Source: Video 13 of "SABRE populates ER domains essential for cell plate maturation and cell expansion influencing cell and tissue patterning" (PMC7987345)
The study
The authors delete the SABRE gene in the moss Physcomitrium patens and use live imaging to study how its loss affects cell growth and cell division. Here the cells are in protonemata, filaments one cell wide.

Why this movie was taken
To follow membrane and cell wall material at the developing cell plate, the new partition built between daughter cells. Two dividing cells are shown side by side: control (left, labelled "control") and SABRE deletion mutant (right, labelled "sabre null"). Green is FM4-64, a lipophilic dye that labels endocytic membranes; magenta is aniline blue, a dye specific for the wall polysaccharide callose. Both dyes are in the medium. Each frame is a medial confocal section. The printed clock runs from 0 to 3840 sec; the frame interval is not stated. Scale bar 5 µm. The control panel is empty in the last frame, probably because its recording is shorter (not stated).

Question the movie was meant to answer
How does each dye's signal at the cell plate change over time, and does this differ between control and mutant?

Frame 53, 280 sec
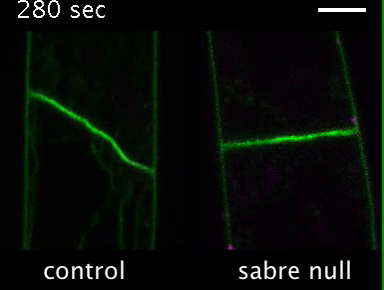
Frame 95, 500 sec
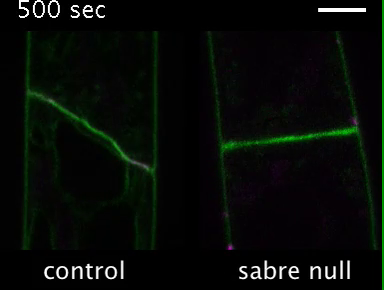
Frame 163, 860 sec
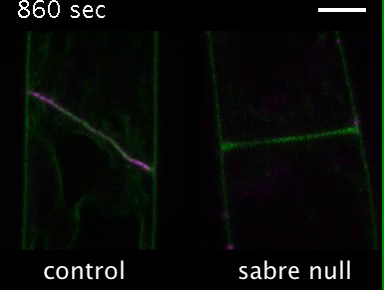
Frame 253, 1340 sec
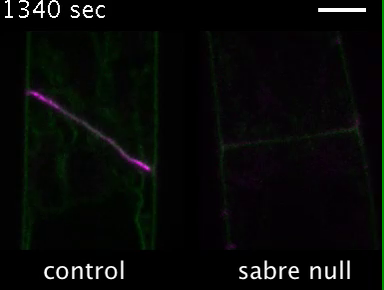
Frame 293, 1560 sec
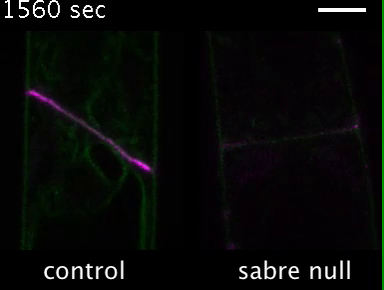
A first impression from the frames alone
Without SABRE the plate spans the cell and attaches, but callose arrives late, weakly and stays sparse in the centre. Seen: control callose is visible by about 240-320 sec and lines the plate by 860 sec. The mutant plate attaches by about 280 sec, shows only a faint trace at its ends from about 1,000 sec, becomes obvious around 1,700-2,060 sec, and is still poor in the middle at 3840 sec. Timing from attachment largely removes the unknown starting stage as an explanation. Inference: SABRE is needed after vesicle fusion and attachment, perhaps for delivering or activating callose synthase or supplying the membrane lipids it works in. Only one cell per genotype is shown.

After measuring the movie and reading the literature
Moss mutant's new wall stains late for callose
In one moss cell lacking SABRE, compared with one normal cell, the new dividing wall reaches the cell sides but shows the wall sugar callose about twenty minutes late and more slowly, as the authors already report from six cells of each type; a pale centre also occurs in normal cells.

The cause could not be tested here: no antibody, tagged synthase or rescue can be run from a movie. What can be tested is timing, in one control and one mutant cell.

When a moss filament cell divides, a membrane plate grows to the side walls and then matures as polysaccharides are laid down in it. The first reader saw that without SABRE the plate arrives, yet callose staining is late, weak and sparse in the centre.

The delay is real in this pair. By eye, the control plate reaches both walls by about 100-170 s and the mutant by about 280 s. The measured FM4-64 ratio climbs gradually and gives no sharp attachment time. After correction for green spill, whole-plate stain clears a fixed threshold at 352 s in the control and 1557 s in the mutant, about 220 against 1280 s after attachment. Even the extreme attachment dates leave 352 against 957 s, and alignment to FM4-64 loss keeps the gap. The mutant also rises more slowly, 1.25 against 2.96 grey levels per minute.

Two parts of the observation weaken. Absolute weakness is insecure, since mutant background is more than double and the panels may be scaled differently. In the paper's graph the mutant mean at 56 min equals wild type at 17 min, so staining is late rather than lastingly low. The sparse centre is not a mutant hallmark: both plates stain from the ends inward. At matched stain the centre is equal at a low level, then poorer in the mutant at higher levels (0.11-0.19 against 0.27-0.31); its final 0.26 matches a second control plate in Video 14 at 0.24-0.28. The authors describe normal plates as donut-shaped.

The paper already contains the main finding. The abstract states it; Figure 8A shows these cells, and 8B plots six per genotype. The inference that SABRE acts after attachment is there too: a membrane marker enters mutant plates on schedule. The authors offer late deposition or slow dye entry, and leave direct regulation or secretion of callose synthase open. The reader's lipid idea has only analogy behind it.

I favour late deposition (about 65%) over restricted dye access (about 25%). All that remains unplotted in Figure 8 is centre against ends over time. One cell per genotype, with mixed results, earns it little weight; measuring it in the twelve cells behind Figure 8B would settle it.

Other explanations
1. Late or restricted dye access (about 25%): the ends stain before the centre in both cells, and the authors offer slow dye diffusion themselves. Against: normal fusion kinetics in Figure 8D. The movie cannot separate it from edge-first deposition.
2. Different starting stage (under 5%): even extreme attachment dates leave 352 vs 957 s; alignment to FM4-64 half-loss leaves about 16 min.
3. Display scaling, laser, dye or bleaching (about 5% for the delay): unequal backgrounds undermine absolute level; matched settings are not stated in the Methods passages read. Figure 8B normalises each cell.
4. Focus or plate bowing: the mutant plate bows by about 4-5 px after 2500 s, after callose onset, so it cannot cause the delay but may affect the late centre ratio.
5. SABRE needed specifically for central callose (about 8%): for it, a lower ratio at mean stain 15-25. Against: equal at stain 10, final 0.26 vs the Video 14 control's 0.24-0.28, and donut-shaped normal plates.

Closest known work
Nearest: PMC7987345 (opened; the source): same cells, same delay, slower rise, same argument that fusion is normal. Left over as new: only the centre/end ratio over time, from one cell per genotype.
PMC8825336 (opened): live Arabidopsis root cell plates gain callose transiently starting from the centre, and blocking it with endosidin-7 stops maturation; species, direction of staining and cause differ.
PMC12619088 (opened, passages): Physcomitrium sphingolipid mutants have incomplete divisions and abnormal aniline-blue deposits at walls; no live callose timing in the passages read and no SABRE.
PMC12270902 (opened, passages): BLTP2, conserved from yeast to human, moves PE from ER to plasma membrane; supports lipid supply by analogy only (SABRE being its plant homologue is background knowledge).
PMC6249969 (abstract in search only): callose synthase GSL8 mutant with cytokinesis defects in Arabidopsis.

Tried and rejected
Discarded a check (scan lines misplaced). Rejected raw red as callose at early times: it is green spilling through video colour compression. Rejected starting stage, saturation and bowing as causes of the delay. Withdrew the uncorrected 0.35-0.49 matched ratio for the control after spill correction. Softened the claim that the Video 14 control is as hollow as the mutant at its lowest: that held for a peak projection, not for the main method. Rejected the sparse centre as a mutant hallmark. Found no SABRE-callose follow-up.

